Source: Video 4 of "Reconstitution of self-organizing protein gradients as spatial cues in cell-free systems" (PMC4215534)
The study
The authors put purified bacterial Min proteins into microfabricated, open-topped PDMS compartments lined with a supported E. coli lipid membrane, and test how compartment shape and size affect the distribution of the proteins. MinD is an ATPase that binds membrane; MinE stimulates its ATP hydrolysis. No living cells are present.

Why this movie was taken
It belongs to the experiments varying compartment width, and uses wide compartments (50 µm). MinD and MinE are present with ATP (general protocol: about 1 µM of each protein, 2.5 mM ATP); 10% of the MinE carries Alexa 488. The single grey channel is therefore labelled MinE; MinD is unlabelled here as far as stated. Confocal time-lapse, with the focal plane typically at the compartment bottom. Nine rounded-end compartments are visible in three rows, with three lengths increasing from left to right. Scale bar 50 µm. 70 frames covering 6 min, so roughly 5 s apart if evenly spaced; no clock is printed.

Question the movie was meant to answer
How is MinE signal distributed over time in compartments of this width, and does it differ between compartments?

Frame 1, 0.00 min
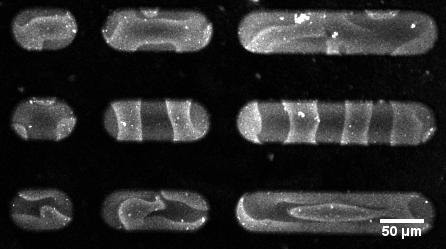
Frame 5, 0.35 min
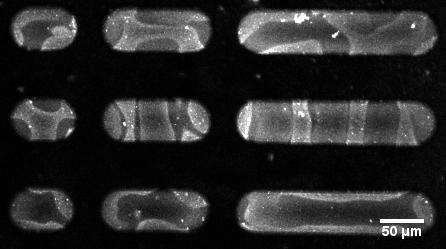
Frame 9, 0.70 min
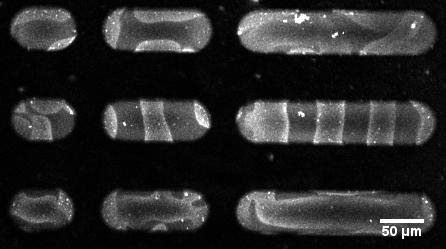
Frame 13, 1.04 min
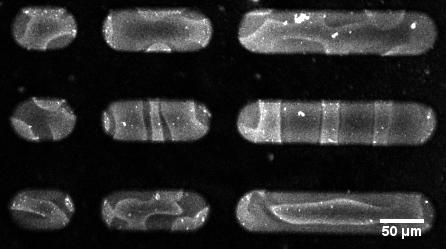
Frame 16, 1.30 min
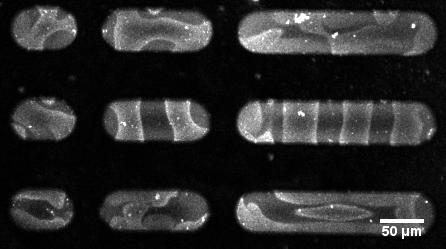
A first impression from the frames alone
Equal-size compartments hold different oscillation modes, perhaps because the banded and centre-to-side modes are nearly degenerate at 50 µm width. Seen: the long middle compartment keeps transverse bands throughout. The long bottom one keeps exchanging a central zone for side-wall zones. The long top one rearranges along oblique fronts. Band spacing is about 60 µm, close to the 50 µm width, and all three hand over at similar timing (about 0.7 min). Inference: a wall-centre-wall pattern fits about one slightly compressed wavelength across the width, while bands fit one wavelength per 60 µm of length. Both modes may then be almost equally favourable, so starting conditions choose and the choice persists. This would be pattern memory in a purified two-protein system. Differences in membrane or fabrication remain possible.

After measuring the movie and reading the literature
Same-size chambers hold different protein wave patterns
In nine wide artificial chambers on one chip, the bacterial Min proteins kept crosswise bands in two chambers, ran mainly lengthwise along the walls in four, and changed or wandered in three, so same-size chambers can differ but the choice is not a dependable memory.

What cannot be tested comes first. No movie restarts a chamber, scans width through 40-70 um or perturbs a pattern. The cause of mode choice, memory and near-equal stability therefore remain inference.

What is seen is clear. Of nine 50 um wide chambers, two keep crosswise bands, four keep fronts mainly along the long walls, two change and one is undetermined. Among three long chambers of matching size (227 um long, 48.8-50.5 um wide), the middle one is banded (+0.73 to +0.80), the bottom one exchanges centre and sides (-0.66 to -0.81) and the top one lies between them but along the walls (-0.42 to -0.57). The medium set also diverges. A variance split agrees, and no imaging artefact was found.

The geometric premise holds: bands have a wavelength near 60 um, and the long bottom chamber fits one compressed wavelength across its width. The rest of the argument is weaker. The two banded chambers cycle in 82-83 s, the other seven in 71-79 s. The medium top chamber turns from -0.47 to +0.29 by its last cycle, as does a short one from -0.44 to +0.21. So a single chamber can show both, but the choice is not reliably kept, and slow drift from evaporation could cause the turn.

The other movies limit the claim. In Video 1, all 42 narrow chambers oscillate along their axis, with mode set by length. In Video 3, two 22-24 um chambers differ while two 14-16 um chambers agree. Divergence is thus not special to a width equal to the band spacing. In Video 2, one of six near-square narrow chambers changes axis.

I favour multistability with choice by starting wave direction, at about 55%. Travelling waves exist before the buffer is removed, which could give each chamber a different start. Hidden chamber differences are the main rival, since both banded chambers share a row. Pinning by aggregates is weakly positive in one banded chamber and absent in the other.

The paper calls the 50 um patterns complex, shows three stills, links switch width to wavelength as a possibility and reports mixed modes for narrow chambers. The nearest known result, PMC4923923, shows different persistent patterns in identical living cells; PMC5473585 shows it with a MinE mutant in chambers. What remains new is small: a wild-type, cell-free case with a period difference from two banded chambers.

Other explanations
1. Fixed chamber differences (membrane, fill height, meniscus, wall tilt), about 25%. For: both banded chambers are in the middle row; short and medium bottom chambers are dimmer (50-58 versus 73-87); fill height matters in PMC8175580. Against: long top and long middle are equally bright (76.7 versus 75.5); no width difference separates the modes; 2 of 9 chambers change. Real fill height is unmeasured.

2. Slow relaxation or drift with evaporation, about 15%. For: medium top and short top move towards bands; periods lengthen in several non-banded chambers (medium bottom 74.1 to 78.8 s, long top 74.1 to 77.2 s); the paper reports slowing from evaporation (Fig 4-supplement 1 legend). Against: long top moves the other way (-0.40 to -0.56), long bottom stays, and the two banded chambers do not slow.

3. Pinning by bright membrane aggregates, about 5%, tested in a check. For: in the long middle chamber 10 spots lie further from band nodes than chance (9.4 px, null 4.2-9.1). Against: no such effect in the medium middle chamber (6.5 px, 13 spots, null 4.5-8.4); spot density does not separate banded (1.2, 2.7 per 1000 px) from non-banded (1.0-9.7). The spots partly cluster, so the positive result is weak.

4. Imaging or display artefact, under 1%.

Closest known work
NEAREST: PMC4923923 (Wu 2016, opened). Same: different patterns (transverse, longitudinal, striped) persist in E. coli cells of identical geometry, width governs transverse onset, starting conditions choose the basin, transitions are rare. It cites the present source paper for the in vitro transverse mode. Differs: living cells, roughly 10-fold smaller.

PMC5473585 (opened). Same: purified MinDE in PDMS chambers, several modes under the same conditions, sometimes alternating in one chamber, called multistability. Differs: MinE L3E mutant, other modes (rotations, travelling waves); wild type gave typical pole-to-pole oscillation.

PMC8175580 (opened). Same: purified MinDE, different patterns in repeats of one condition; hysteresis in simulation. Differs: laterally wide chambers, controlled by bulk height.

PMC6117030 (opened). Model: several standing waves coexist in one rectangle, more as size grows.

PMC5217063 (opened at keyword passages). Pattern selection rules in closed chambers; no equal-size comparison in those passages.

LEFT AS NEW: wild-type purified MinDE, crosswise bands beside centre-to-side oscillation in equal-size 50 um chambers, with a period difference and one or two recorded conversions.

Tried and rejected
Equal timing: rejected, both banded chambers are slower than all seven others; n = 2 banded.
General persistence: rejected, 2 of 9 change and 1 is undetermined.
Divergence only where width matches band spacing: not supported, it also appears at 22-24 um in Video 3. My earlier statement that divergence simply accompanies width is withdrawn: two 14-16 um chambers agree, and 1 of 6 selected near-square narrow chambers changes axis sign.
Size or brightness as the cause: not supported.
Pinning: weakly positive in one chamber, absent in the other.
Universal decay to bands: rejected, long top moves away.
Corrected measurements: widths in a check underestimated the dim bottom row and were replaced by half-maximum edges. Lengths in a check used a wrong bar reading (56 px); the bar is 67 px, so chambers span 8-63 um and mode switches between 43 and 51 um. A check tested only symmetry along the axis; orientation was tested in a check (42 of 42 axial).
Not done: Video 5 (necked chambers) was not opened; restart, width scan and perturbation are impossible with these files.

